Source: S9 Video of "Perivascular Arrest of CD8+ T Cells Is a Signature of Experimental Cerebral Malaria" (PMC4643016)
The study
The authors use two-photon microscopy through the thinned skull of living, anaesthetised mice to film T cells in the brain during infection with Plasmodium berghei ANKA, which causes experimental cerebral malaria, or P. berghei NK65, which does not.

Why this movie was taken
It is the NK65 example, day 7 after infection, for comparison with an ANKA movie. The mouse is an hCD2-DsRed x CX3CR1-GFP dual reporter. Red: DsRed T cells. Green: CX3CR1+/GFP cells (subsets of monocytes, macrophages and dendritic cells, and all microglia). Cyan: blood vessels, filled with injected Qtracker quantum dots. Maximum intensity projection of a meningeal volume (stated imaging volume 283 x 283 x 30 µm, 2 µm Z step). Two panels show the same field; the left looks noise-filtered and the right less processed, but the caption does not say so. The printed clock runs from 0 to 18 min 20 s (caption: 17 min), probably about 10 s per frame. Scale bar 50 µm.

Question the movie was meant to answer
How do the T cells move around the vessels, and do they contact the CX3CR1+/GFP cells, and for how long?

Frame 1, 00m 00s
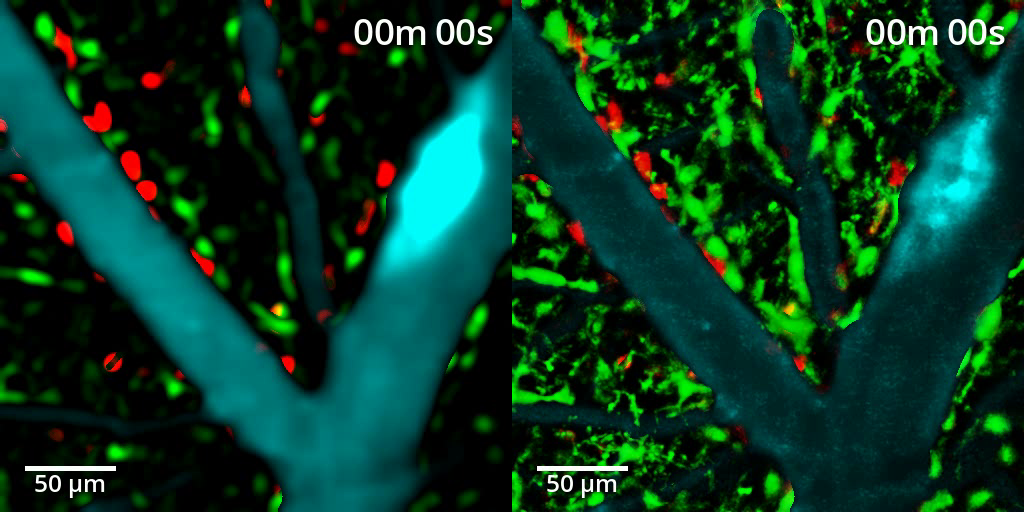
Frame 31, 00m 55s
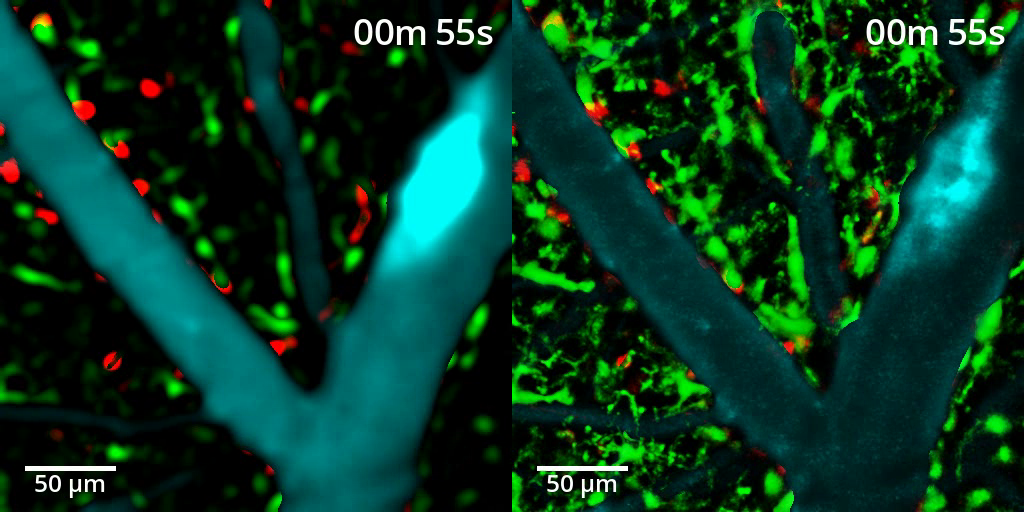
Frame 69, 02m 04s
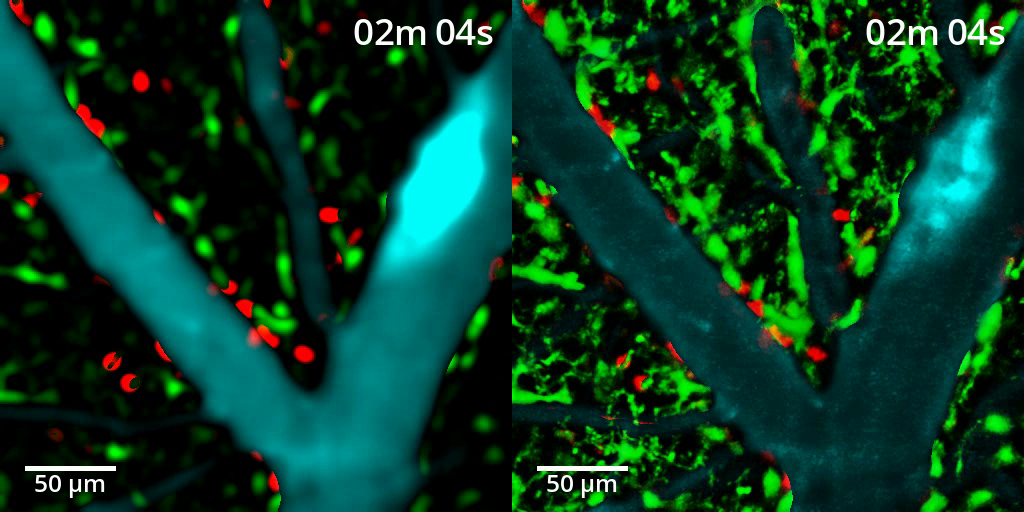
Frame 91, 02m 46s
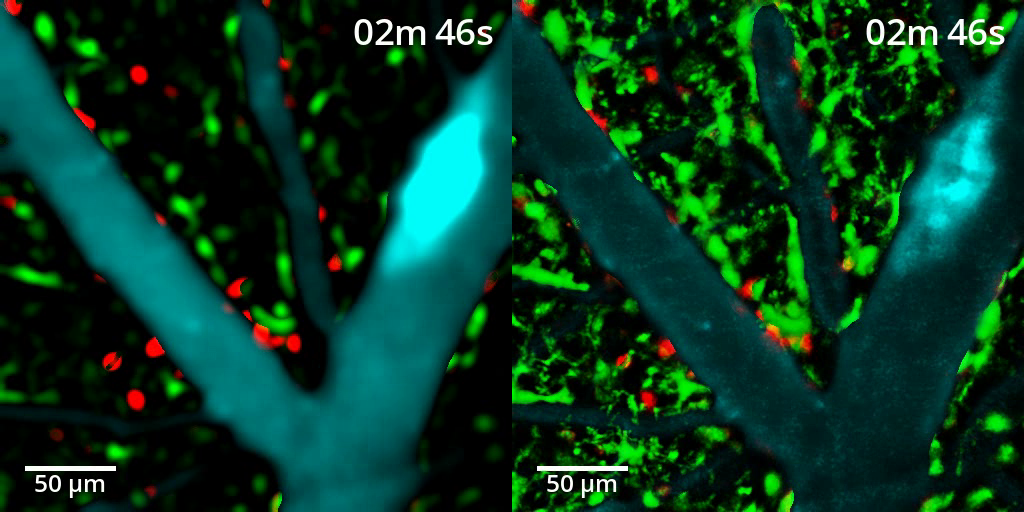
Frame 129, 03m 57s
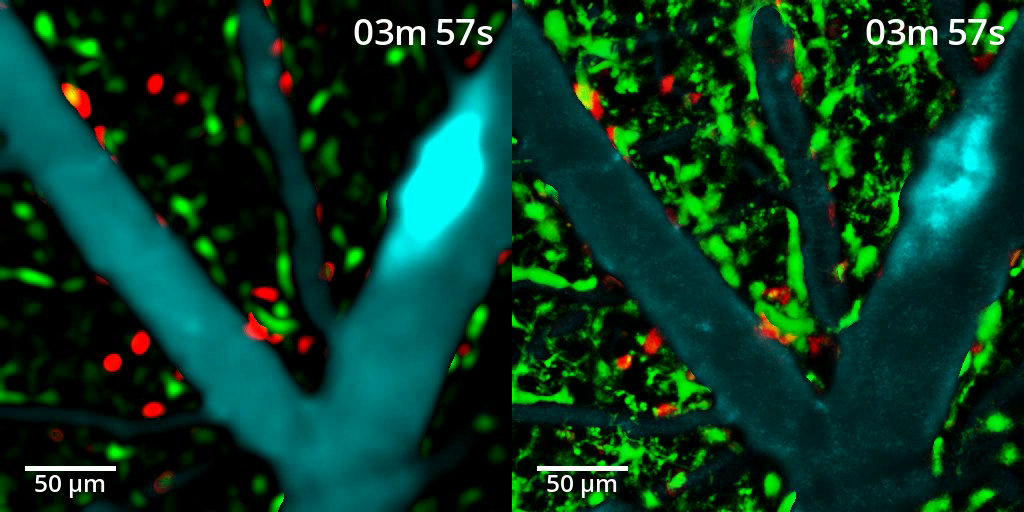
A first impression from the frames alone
An unreported immobile DsRed sliver sits in or against the vessel wall while other T cells crawl past it. Seen: a small DsRed sliver keeps the same place on the vessel edge, within a few micrometres, in the sheets from 00m 00s to about 14m 10s. Passing T cells hide it for short periods, for example around 07m 11s, and a sliver lies at the same place at 18m 20s. The notes list two immobile T cells and miss this one. It also changes a reading: one lobe of the 'waisted' or 'two-lobed' bodies described at 14m 52s-16m 44s lies at this spot, so that lobe may be this fixed cell overlapped by a passer, not two crawlers in tandem. Inference: a cell arrested on the luminal wall, held between endothelium and basement membrane, or mostly hidden under the vessel. A non-T DsRed body or debris is also possible. A wall-bound arrested cell among roamers would matter because stable wall arrest is expected of the ANKA condition.

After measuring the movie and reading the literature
One confined red body at a vessel edge
In one mouse with the malaria strain that does not cause brain disease, one small dim red body stays within about 3 micrometres of the same spot on a vessel edge for 14 minutes while other T cells crawl past, but red signal inside vessels is almost absent from this movie's display, so its side of the wall, full size and cell type cannot be told.

First, what could not be tested: there is no z-stack, vascular antibody or T-cell marker, so the side of the wall, the cell type and the cause of retention are open.

What is seen is one body in one NK65 movie. Most T cells crawl along the large left vessel; at one place on its inner border, opposite a branched GFP cell, a small dim red body does not leave. It is present in 56 of 56 unobscured steps from 0 to 14.2 min in both panels, while the same test at 21 other border sites gives 9-28 of 56 (left) or 10-35 (right). It returns after a bright passer crosses it near 7 min. A relay of passers is thus unlikely for this period.

Three results go against the first reader. The body is confined, not immobile: it shuffles up to 2.9 µm at a median 3.3 µm/min, with an immobile cell and an equally dim spot at 1.2-1.3; part may be vessel-edge motion (correlation 0.37). Its signal falls to about half at 17.2-17.9 min before a body is again there; a GFP+ body goes by then, so either occlusion or replacement fits. And the lobe of the late two-lobed shape is about 3 µm off the mean place and far brighter at first, so it is not simply this sliver.

Its centre is 1.9 µm outside the tracer edge, against a median of 5.2 µm, but within the range of other blobs. Red is almost absent over the vessel core here (0.000014, against 0.024-0.037 in S4, S6, S7), and the sliver's vessel-side edge is steeper than its outer one. It may be the visible edge of a larger, partly masked body. Against this, masking S6 made no new slivers. Masking of this display is inferred from the Methods and S13 Fig.

Static wall-side red sites are found in 3 of 4 other movies: 3 in NK65 S6, 0 in NK65 S7, 8 and 14 in ANKA S8 and S4. Fig 4F plots three strongly arrested NK65 cells and Fig 5D two long NK65 contacts, the latter from this movie. Wall arrest in ANKA is reported elsewhere (PMC5131904). The body is real and unmarked, but belongs to a rare class the authors plotted. An autofluorescent or dye-laden body is not excluded.

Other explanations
1. Autofluorescent or dye-laden body in the wall, or a perivascular macrophage (about 20%). For: dim, fixed, a constant tracer-bright punctum about 6 µm away in the right panel, other small fixed red/green specks at vessel edges. Against: more motion than spot B; right-panel red 64 against green 34. Not excluded; no spectral test possible.
2. T cell arrested on the luminal face, or held beneath the endothelium (about 12-15%, a subset of the T-cell reading). For: nearer the lumen than most passers, steeper vessel-side edge. Against: 1.9 µm is within the range of the other blobs; no z data; the display holds almost no intravascular red. Untested.
3. Relay of passing cells (under 5% for 0-14.2 min; about 30% for the body seen at 18.1-18.3 min). Against the first: 56 of 56 against at most 35 of 56 at 21 other border sites. For the second: the signal drop at 17.2-17.9 min.
4. Pure channel-edge, drift or compositing artefact (under 5%). Against: both panels show it (they share raw data, so this is not independent), other border sites do not, tissue shifts are mostly below 0.5 px with one 1.8 px excursion.

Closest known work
PMC4643016 (opened; source; nearest): same movie; plots rare arrested NK65 cells and two long contacts in S9. Left as new: only the location and course of this one unmarked body, and that S9 shows almost no red inside vessels.
PMC5131904 (opened): in ANKA, parasite-specific CD8 T cells arrest on or crawl slowly along luminal and extravascular vessel surfaces; a vascular mask defines luminal cells. Differs: ANKA, transgenic cells.
PMC4102563 (opened): adherent leukocytes in brain vessels in ANKA, defined as stationary for 30 s or longer; the term NK65 gave no passage.
PMC2365375 (abstract only): neutrophils remain in venular walls over 30 min in hamster cheek pouch; other cell and tissue.
Searches in checks gave nothing on an NK65 T cell held in a brain vessel wall.

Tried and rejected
First duplicate test ran out of memory. First border kymograph used a bad polynomial line, replaced by a straight one. High-threshold vessel masks misplaced walls in S6 and S7, redone in a check. Step speeds of passers included static lettering and are not used. Fixed sites share no brightness signal, so focus change was neither shown nor fully excluded. Artificial masking of S6 did not make new slivers, which counts against clipping as a general source of such shapes. Strict immobility and unbroken identity to 18:20 were dropped. S5, S10 and S11 were not opened.

